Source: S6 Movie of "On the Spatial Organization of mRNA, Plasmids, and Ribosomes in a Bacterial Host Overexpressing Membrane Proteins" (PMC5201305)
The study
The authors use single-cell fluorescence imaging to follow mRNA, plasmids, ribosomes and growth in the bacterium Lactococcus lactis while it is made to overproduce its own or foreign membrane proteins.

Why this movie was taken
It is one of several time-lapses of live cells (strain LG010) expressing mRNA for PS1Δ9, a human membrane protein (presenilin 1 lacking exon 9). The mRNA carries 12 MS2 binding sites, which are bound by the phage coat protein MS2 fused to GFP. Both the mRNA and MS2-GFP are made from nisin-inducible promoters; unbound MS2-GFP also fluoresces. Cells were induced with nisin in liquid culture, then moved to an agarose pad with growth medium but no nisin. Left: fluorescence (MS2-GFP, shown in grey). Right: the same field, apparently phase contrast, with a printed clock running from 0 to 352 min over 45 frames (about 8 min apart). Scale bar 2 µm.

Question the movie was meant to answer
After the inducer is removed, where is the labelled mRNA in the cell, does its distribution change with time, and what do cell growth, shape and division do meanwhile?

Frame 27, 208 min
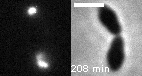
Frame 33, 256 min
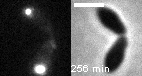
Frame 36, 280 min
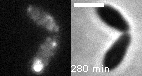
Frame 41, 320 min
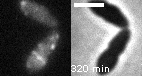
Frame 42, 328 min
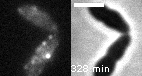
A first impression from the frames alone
Cell-filling haze starts in both sisters together although only one has lost its focus. Seen: faint haze extends through both bodies by 256 min and is clear in both at 264 min, while the second daughter still has a bright intact focus. Inference: haze onset is not simply the output of focus dissolution. Both sisters, probably already with separate cytoplasms, seem to share a trigger or inherited timer, such as late GFP maturation, renewed MS2-GFP synthesis, or MS2-GFP exceeding the binding sites left on decaying mRNA. Such late synthesis or maturation is unexpected hours after nisin removal, unless nisin persists or the promoters leak.

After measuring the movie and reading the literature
Sister cells brighten together as RNA clumps dissolve
In one of the two sister pairs that could be compared, hours after the inducer was removed, a cell-wide glow began in both sisters within about one 8-min frame while one still had its bright RNA clump, and total light later rose about 1.8-fold, from an untested cause.

Two sister Lactococcus cells each carry a dense polar cluster of foreign membrane-protein mRNA, lit by MS2-GFP, four hours after leaving the inducer. Is the later cell-wide glow just the clusters falling apart? The deciding tests (a translation inhibitor, a second reporter, many sister pairs, unsaturated raw data) cannot be run here, so cause and shared trigger remain untested.

The glow is real and starts nearly together, in 2 of 2 sisters. Away from the foci the lower body leaves baseline at 248 min and the upper at 256 min; frame 31 is still baseline. At 264 min the upper focus has gone, while the lower remains saturated with unchanged fitted content, although its body is 2.7 times brighter. The rise also appears beside the neck, far from focus halo. Background, noise and sharpness are steady, and a brighter lamp would have lifted the lower focus.

Light is not conserved later. The panel goes from 71k to 133k between 240 and 288 min; clipping hides at most about 5k per sister. Dissolution alone therefore does not explain the full glow. Onset is less secure: lower total stays flat at 232-256 min, the upper focus already dips at 248 min, and saturation could hide loss in the lower focus. Gamma is unknown, so 1.8-fold is approximate.

The shared trigger is weak. Synchrony within a frame holds in 1 of 2 pairs; S7 sisters differ by 16 min, without a measurable net gain, and the early-hazing sister loses total light at that frame. In S5, where foci never dissolve, there is no haze and light fades. Sisters share history, and residual cytoplasmic continuity is unlikely but not excluded.

The likeliest cause, at about 40%, is increased MS2-GFP synthesis added to release: the paper shows ribosomes increasing when clusters clear. That is inference, and the same passage reports loss of nisin-driven transcription. These cells also grew earlier, and only the lower sister clearly speeds up later. Overflow of a filled cluster is plausible, since lower light rose for two hours beforehand, but the step after 256 min argues against overflow alone. Changed GFP brightness is not excluded.

The source text and Fig 2 describe break-up coinciding with growth, but not, in what I read, sister timing or net gain. Related cases are polar foci dissolving on regrowth and coat-protein/RNA granules that store and shed protein. I rate this a new case of a known kind, resting on one pair.

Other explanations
1. Overflow: ongoing synthesis outruns binding sites on decaying mRNA, about 22%. For: lower total rises from about 21k at 136 min to 40k at 240 min, largely in the focus. Against: the panel gains 0.5k in 248-256 min, then 19k, 14k and 13k per frame; clipping hides too little to make that step. It may combine with the best explanation.
2. Redistribution from each sister's own focus with coincident timing, about 20% as the whole story of onset; it cannot give the later net gain. For: upper focus dips at 248 min; lower total flat at 232-256 min; S7 sisters run on separate schedules. Against: lower focus fit flat to 264 min; totals later rise about 1.8x.
3. Brightness change (dequenching, internal pH, oxygen-limited GFP maturation), about 15%. Not testable here. Against: a uniform change should brighten the lower focus too.
4. Lamp, exposure, display contrast or focal shift, about 3%. Against: steady background, noise and sharpness; lower focus unchanged.
5. Cytoplasm still shared, bearing on the trigger rather than the light source. For: no step at 288 min (61, 63, 61). Against: steps at other times (upper against lower 8 and 26 at 248, 55 and 39 at 264, 90 and 58 at 272, 50 and 85 at 296) and a deep pinch from 200 min. Bound mRNA can also differ across an open neck, so not excluded.

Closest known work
Nearest: PMC5201305 (opened; source). Same movie; reports cluster break-up with growth change and ribosome recovery. Left as new: near-simultaneous haze in one sister pair and the net light gain.
PMC8858994 (opened, passages): E. coli polar phase-bright foci dissolve as regrowth starts. Same dissolution with regrowth; differs in being presumed protein aggregates, with no mRNA label or sister haze in passages read.
PMC9649756 (opened, passages): coat-protein/RNA granules in E. coli store and shed coat protein like a capacitor. Close to overflow; no growth switch or sister timing in passages read.
PMC4822139 (search abstract only): memory in timing of E. coli growth resumption.
PMC6913125 (search abstract only): free coat-protein background limits MS2 imaging.

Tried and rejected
Lamp, exposure, contrast and focus change. Halo of the bright focus: beside-neck measurements also rise. Clipped focus light as the source of the whole gain: fits add at most about 5k per sister. My earlier claim that the lower sister's order is independent of display mapping is withdrawn, because saturation can hide loss inside the focus. My earlier use of S7 as haze before focus loss is withdrawn, because that sister's total falls at the same frame. First mask script failed on array shape and was redone. Fits after about 272 min are unreliable because foci are no longer single spots. S7 background is clipped to zero. Searches 28-30 and 32-35 found no direct match; most hits were off topic.

